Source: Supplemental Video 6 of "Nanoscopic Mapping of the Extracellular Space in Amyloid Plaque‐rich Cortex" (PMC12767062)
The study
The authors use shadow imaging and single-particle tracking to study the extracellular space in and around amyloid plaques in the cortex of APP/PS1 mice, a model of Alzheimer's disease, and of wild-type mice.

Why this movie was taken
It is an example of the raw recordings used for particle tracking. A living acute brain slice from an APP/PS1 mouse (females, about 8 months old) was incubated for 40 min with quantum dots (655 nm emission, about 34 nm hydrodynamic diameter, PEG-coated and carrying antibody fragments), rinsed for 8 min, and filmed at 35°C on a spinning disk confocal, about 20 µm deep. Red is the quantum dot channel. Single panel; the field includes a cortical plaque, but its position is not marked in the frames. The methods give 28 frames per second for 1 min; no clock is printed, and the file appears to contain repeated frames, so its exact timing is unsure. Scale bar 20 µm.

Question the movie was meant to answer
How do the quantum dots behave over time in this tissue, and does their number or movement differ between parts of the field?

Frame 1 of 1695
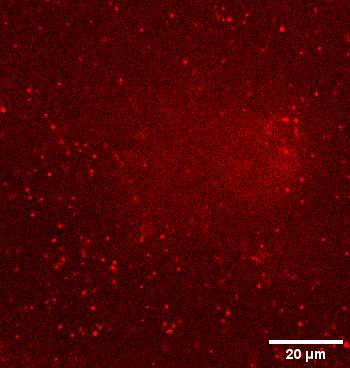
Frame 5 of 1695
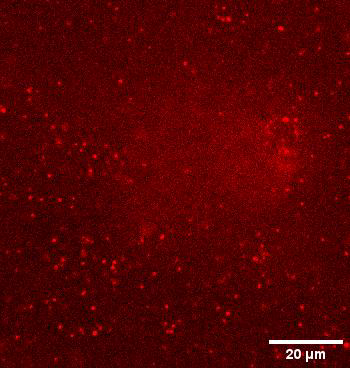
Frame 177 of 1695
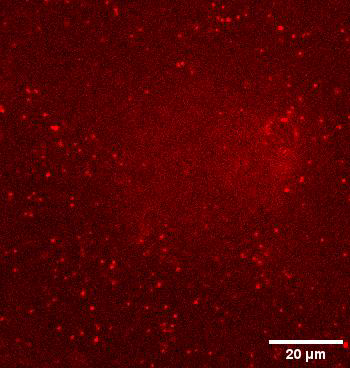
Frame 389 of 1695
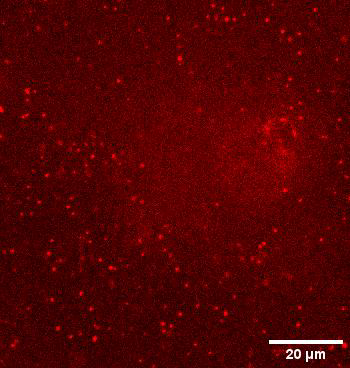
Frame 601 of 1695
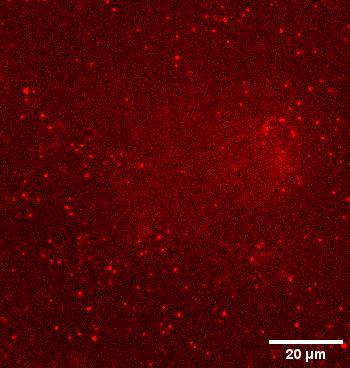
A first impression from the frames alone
Wandering dots trace hollow rings a few micrometres across. Seen: at the upper right, dot positions over the minute surround an empty patch, giving a ring about 3.5 µm across. In the left neuropil a dot travels around a path about 2–2.5 µm wide and revisits places. Inference: the dots may be moving in the sheet-like cleft around a dendrite or other process seen in cross-section. If so, the tracks outline single processes and motion is effectively one-dimensional in this plane, so planar diffusion analysis would misreport it.

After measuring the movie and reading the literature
Quantum dots circle closed micrometre-sized rings in brain slices
In one brain slice from an Alzheimer's-model mouse, nanoparticles at four places moved around closed rounded outlines about 2 to 4 micrometres across and rarely or never crossed the middle.

What encloses these dots cannot be settled here: the movie has no membrane label and no depth information. The hollow rings themselves are real.

After drift correction, the summed positions draw four closed circles 4.1, 2.8, 2.2 and 1.8 µm across. Two lie where the first reader said. Single frames show compact dots, as narrow as stationary ones, moving along the contour. A dot wandering over a filled disc would be inside half the radius about 20% of the time; the rings show 0, 5, 7 and 0.3%. None of 1,000 simulations per ring and speed was as empty, and none had such an excess of motion along the contour over motion across it. The rings were picked after looking, and my automatic scan also gives false hits where mobile dots are crowded, so the claim rests on these individual tests.

The reader proposed the cleft around a dendrite cut across. That explains an empty middle, and it remains good for the slow smallest ring. It fits the other three less well. Their dots diffuse at 1.3-2.6 µm²/s and, if free to move along a cylinder, should be in focus only 5-12% of the minute. They are seen in 38-63% of frames. The largest ring's case weakens if the focal depth is ±1 µm (0.5% of simulations reach it). Another ring's dot is detected only from frame 334. Replacement by new dots is not excluded.

I therefore favour, at about even odds, a closed shell around or lining a rounded body. With a ±1 µm depth, a shell predicts how often the middle is visited in two rings and four filled patches, where a filled sphere predicts far more. The same model fails for two rings and one patch, and dots crossing the middle are not generally dimmer. A z-stack, 3D tracking or an extracellular shadow image would decide it.

The wild-type slice shows no rings, although three of the four would have been found if planted. Its dots are less mobile, and it is one field, so this says nothing firm about genotype. The in vivo movie was unusable.

The paper does not report rings in the passages read or in Figures 3, 4, 5 and 7. It analyses planar motion, but the rings hold only about 1.5% of positions, so its pooled values are little affected. The nearest paper opened tracks the same kind of dots in hippocampal slices; closed circuits were not found there. Following cell outlines is expected of an extracellular probe. What remains new is four measured examples and the unusual retention of three.

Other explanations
1. Extracellular cleft around a process in cross-section (first reader), about 32%. For: empty middle; fits C best (1.8 µm, slow, retention weakly against) and A could surround a capillary or large process. Against: fast A, B and D should leave focus along z; a cylinder wall predicts no inner positions, yet B and D show 5 and 7%.
2. Free dot inside a vacuole, phagosome or damaged cell, about 10%. For: retention, fast motion, cut slice. Against: a filled sphere predicts 25-35% inside half the radius, against 0-7% in the rings. An endocytosis blocker did not alter the motion of such dots in cultured hippocampal slices (PMC10242443), which is not this tissue.
3. Partly sampled filled patches or chance arrangement, about 4%. For: crowded mobile discs produced 6 false scan hits. Against: 0 of 1,000 simulations per ring and speed were as empty.
4. Defocus ring, drift or compression, about 4%. Against: compact spots, opposite-side anticorrelation (weak in A), drift correction.

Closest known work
Nearest: PMC10242443 (opened, passages). Same: 655 nm quantum dots with F(ab')2 fragments tracked in brain slices, confined and heterogeneous motion assigned to extracellular space, trajectory orientations, endocytosis-block control. Different: no closed circuits in the passages read. Left as new: four closed hollow contours with measured size, speed around the contour and retention.
PMC9479209 (opened, passages): nanotube local width and speed near synapses, with a caveat that tracking is not 3D; no closed contours in passages read.
PMC7591815 (opened, passages): review with nanotube maps of channels; none found there.
PMC7351768, PMC10410222 (not opened; abstracts): wider space in synucleinopathy; sheet and void models.
That extracellular probes follow cell outlines is established knowledge.

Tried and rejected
Rejected: chance, filled-disc and defocus explanations per ring. Withdrawn: using the scan count as proof, since crowded mobile discs also give hits. Corrected: WT area is about 2 times, not 2.2; ring A's step ratio of 2.6 was contaminated by a static dot and is 9.6 when masked; D does not last the whole movie. Not supported: serious distortion of the planar analysis (the rings hold about 1.5% of localisations), a link to the plaque (rings lie roughly 17-70 µm from the brightest haze, estimated from coordinates; the haze is not proven plaque), or a WT difference. The comparison with the paper's median diffusion of 0.07 µm²/s is loose because that value comes from the first 4 planar MSD points.

